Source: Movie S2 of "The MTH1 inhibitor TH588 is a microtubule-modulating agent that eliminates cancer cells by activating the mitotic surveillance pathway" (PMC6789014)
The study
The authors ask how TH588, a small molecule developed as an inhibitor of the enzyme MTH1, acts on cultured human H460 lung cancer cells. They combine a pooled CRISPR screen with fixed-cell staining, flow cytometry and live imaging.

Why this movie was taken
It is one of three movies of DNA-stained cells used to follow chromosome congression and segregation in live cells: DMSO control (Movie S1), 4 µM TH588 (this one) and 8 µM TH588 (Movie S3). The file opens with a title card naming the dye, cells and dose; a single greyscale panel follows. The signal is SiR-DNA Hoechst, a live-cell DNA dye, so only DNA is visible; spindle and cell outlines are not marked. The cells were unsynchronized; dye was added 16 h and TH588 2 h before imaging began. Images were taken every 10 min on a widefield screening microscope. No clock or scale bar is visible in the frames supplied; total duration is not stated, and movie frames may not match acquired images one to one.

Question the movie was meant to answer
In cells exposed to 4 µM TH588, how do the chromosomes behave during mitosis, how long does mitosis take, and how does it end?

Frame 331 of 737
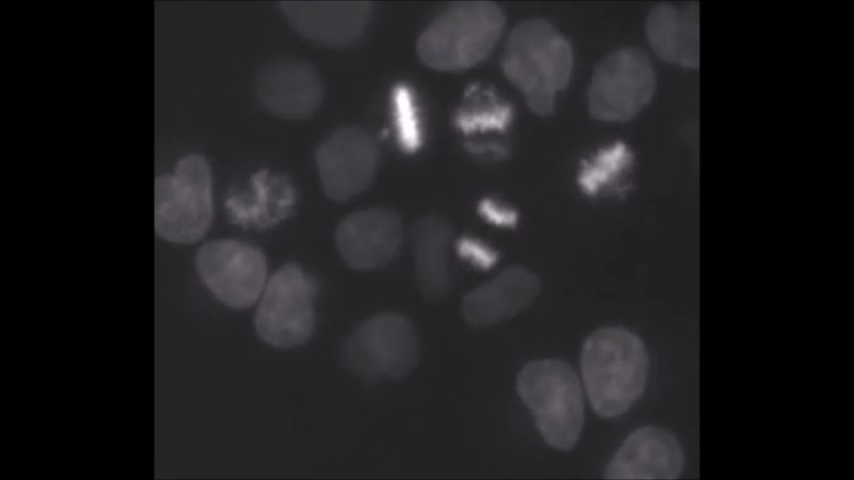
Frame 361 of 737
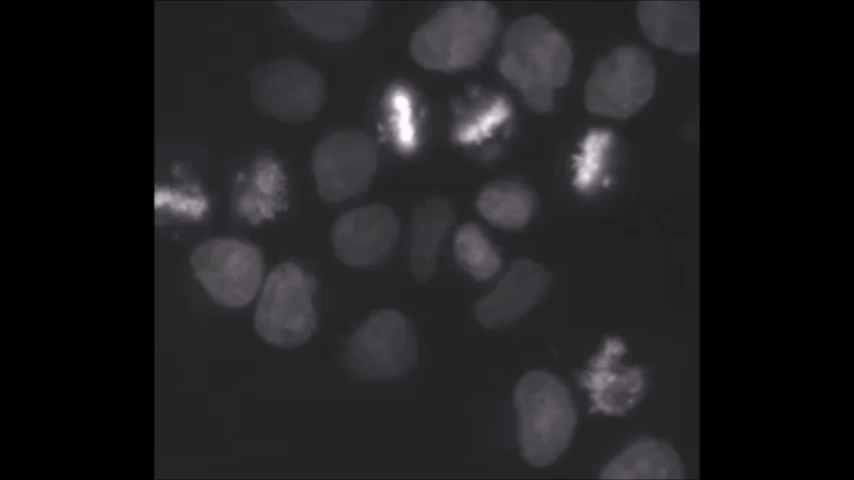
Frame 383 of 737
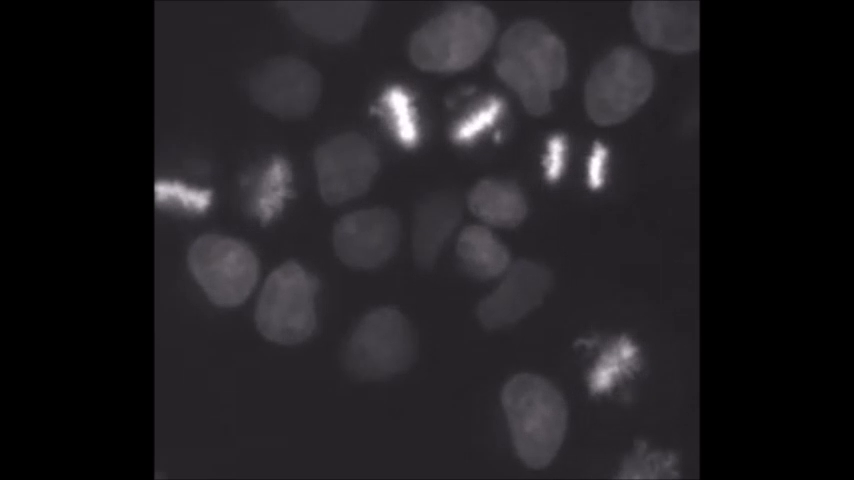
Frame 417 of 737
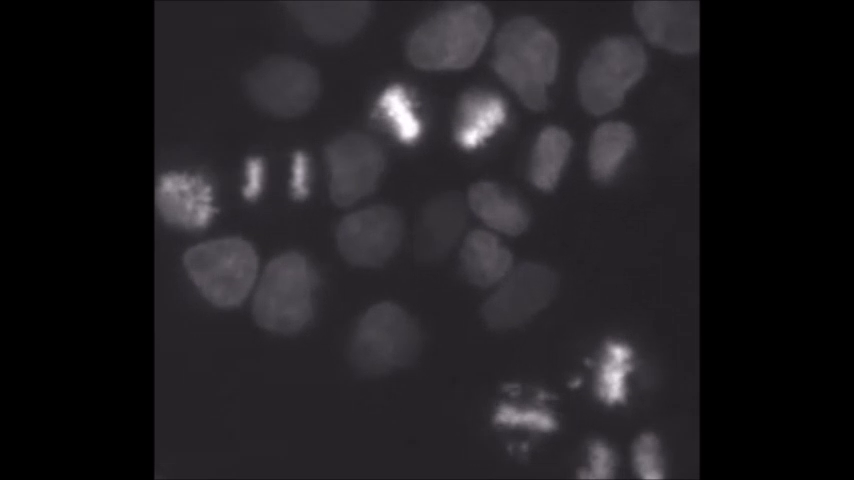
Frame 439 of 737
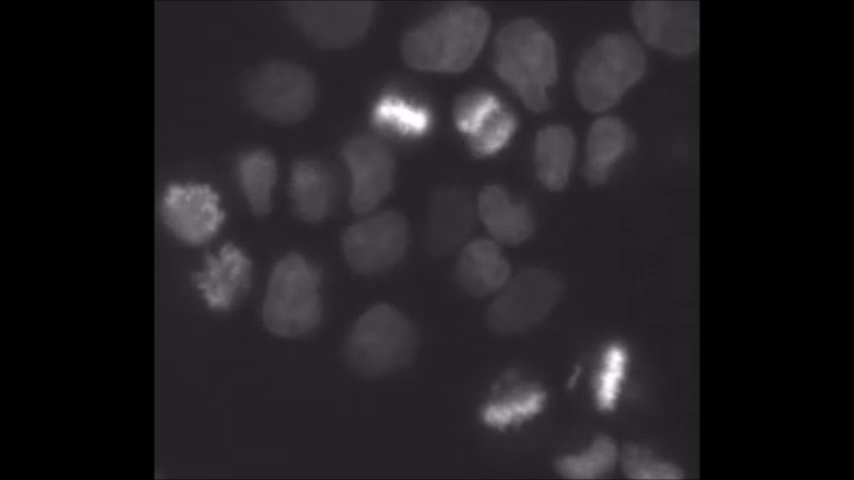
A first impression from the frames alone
Anaphase after long arrest looks broad, ragged and slow, while earlier releases give compact, well-parted bars. Seen: cells released after about 1 to 3.5 hours (frames 331, 383, 417, 503, 670, 691) mostly show narrow parallel sister bars with a clear gap. The second cell, held over six hours, instead shows thick, close bands (439), masses still touching at 455 and 461, and separate nuclei only by 481. The farther distant cell, held about ten hours, gives hazy ragged masses (623). The nearer one, held nearly seven hours, gives rounded granular sets (585), though well separated. Inference: long arrest may change the mechanics of anaphase, through partly lost cohesion beforehand, unsynchronised separase action after gradual cyclin B loss, or weak spindle elongation. This would be a cost beyond delay, not captured by counting clean divisions. Tilted spindles and saturated signal could exaggerate it: the cluster cell, delayed under three hours, also looks granular at 585 after a face-on plate.

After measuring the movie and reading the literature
Long-held cells divide raggedly: only partly upheld
In one movie of drug-delayed lung cancer cells, all four cells held in mitosis for about five hours or more had broad chromosome sets just after division began, but two of them were also tipped toward the camera, which broadened two quickly dividing cells as well, so only two cells, and convincingly only the one held ten hours, look truly abnormal.

TH588 slows microtubules and holds cells in metaphase. The first reader asked whether cells held longest then divide badly. Nothing here can settle the cause: there is one focal plane, one image per ten minutes and no spindle or centromere label. I separated the movie into its 151 real images and followed 14 anaphases from entry to parting.

The broadness is there. One image after onset, 4 of 4 cells held about five hours or more had sets 24-34 px wide, against 2 of 10 released sooner. But those two, held 70 and 160 minutes, had plates facing the camera, and so did two of the long-held four. Of five tilted plates, four gave broad sets; of nine edge-on plates, only the two longest-held cells did. Width followed tilt (0.67) and arrest length (0.57), each keeping a correlation with the other held fixed. Without those two longest-held cells, arrest length no longer predicted width convincingly.

Slowness is mixed. Two images after onset, separation did not differ between long- and short-held cells (40-56 against 45-61 px). Earlier there is a hint of lag: of cells caught just parting, 3 of 3 long-held were less separated one image later (31-35 px) than 6 of 6 short-held (40-46 px). I noticed this afterwards, and one outline is poor. The second cell, the main example, was misread from widely spaced stills: its sets have parted by 443, one sharp, one out of focus, and touch again only at 451-463.

The nearer distant cell began nearly normal and broadened one image early, within sampling error. The farther one, held about ten hours, is abnormal: it opens without a clean gap, parts about one image late and forms lobed nuclei. One of its sets also drops out of focus, so some haze is optical.

Candidate causes remain untested. Cohesion loss after long metaphase is known, as are TH588 divisions with uncongressed chromosomes. SiR-DNA under light tangles chromosomes, and 1 µM was present for 16 hours before imaging; compact anaphases later in this movie argue against dye alone. One 8 µM cell held about 230 minutes divided compactly, but neither other movie opened gave an anaphase after more than four hours.

The paper, in what I read, measures duration and arrest, not anaphase quality; supplementary Fig. S2 was not viewed. What remains is one interesting, confounded cell and a weak trend.

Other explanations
1. Real cost of arrest through partly lost cohesion (about 0.2 for K, less elsewhere). For: K ragged, late by an image, lobed nuclei; cohesion loss after hours in metaphase is established (PMC3149067). Against: K's plate stays compact and edge-on to 615; no centromere label; taxol prevented scattering in that paper, and TH588 also damps microtubules, which might protect cohesion (inference).
2. Weak spindle elongation from the drug itself (about 0.15). For: early lag in D, G, K. Against: short-held cells in the same drug part quickly; D and K catch up. No spindle seen.
3. Dye and light injury (about 0.15-0.2 for K). For: SiR-DNA causes dose-, time- and light-dependent entanglement and poor spindle elongation at nanomolar doses (PMC10509460); here 1 µM from 16 h before imaging; plate brightness rises with arrest length (0.65, p=0.01). Against: width does not follow brightness (0.04); later-dividing N, O, P are compact; no thick bridges seen.
4. Early decondensation at exit (about 0.35 for J). For: J starts narrow and well parted, then broadens one image before N, O, P, B. Against: one image is the sampling error.
5. Uncongressed chromosomes at release (about 0.2 for K). For: a satellite DNA spot beside K's plate up to 615; dividing with uncongressed chromosomes under TH588 is reported (PMC8657032). Against: the spot cannot be traced into a daughter.
6. Saturation: only K has clipped pixels at its plate (236); it cannot explain the others.

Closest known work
Nearest: PMC3149067 (passages opened): extended metaphase arrest leads to uncoordinated chromatid separation in HeLa and other cells. Same: hours in metaphase as the suspected cause. Differs: plates scatter during arrest, with other perturbations; here J's and K's plates stayed compact until anaphase. Left as new: at most one ten-hour TH588-treated H460 cell with a ragged anaphase from a tight plate, plus weak hints in others.
PMC8657032 (passages opened): TH588 in U2OS, HeLa, RPE-1; 14% of U2OS entered anaphase with uncongressed chromosomes. Same drug; no anaphase-shape-versus-duration analysis in passages read.
PMC10509460 (passages opened): SiR-DNA itself impairs segregation and anaphase elongation; a rival cause.
PMC3492190 (abstract only): cohesion fatigue under APC/C inhibition.
PMC12550545 (abstract only): review of mitotic duration and cell fate.

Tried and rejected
First segmentation lost one sister in tilted or drifting pairs; its separations were discarded and crops re-centred. Its plate ratios were kept as the tilt proxy, though G's crop is clipped at one end. Some a check outlines remain poor: D at 473, I at 529 and K at 619 are split by fit, not by a visible gap; H at 515 and E at 469 take in a neighbour. Brightness as a driver of width was tested and rejected. On rechecking I withdrew two of my own statements: that tilt explains most of the long-held cases (it covers 2 of 4), and that only K lags (D and G also part less in the first image).

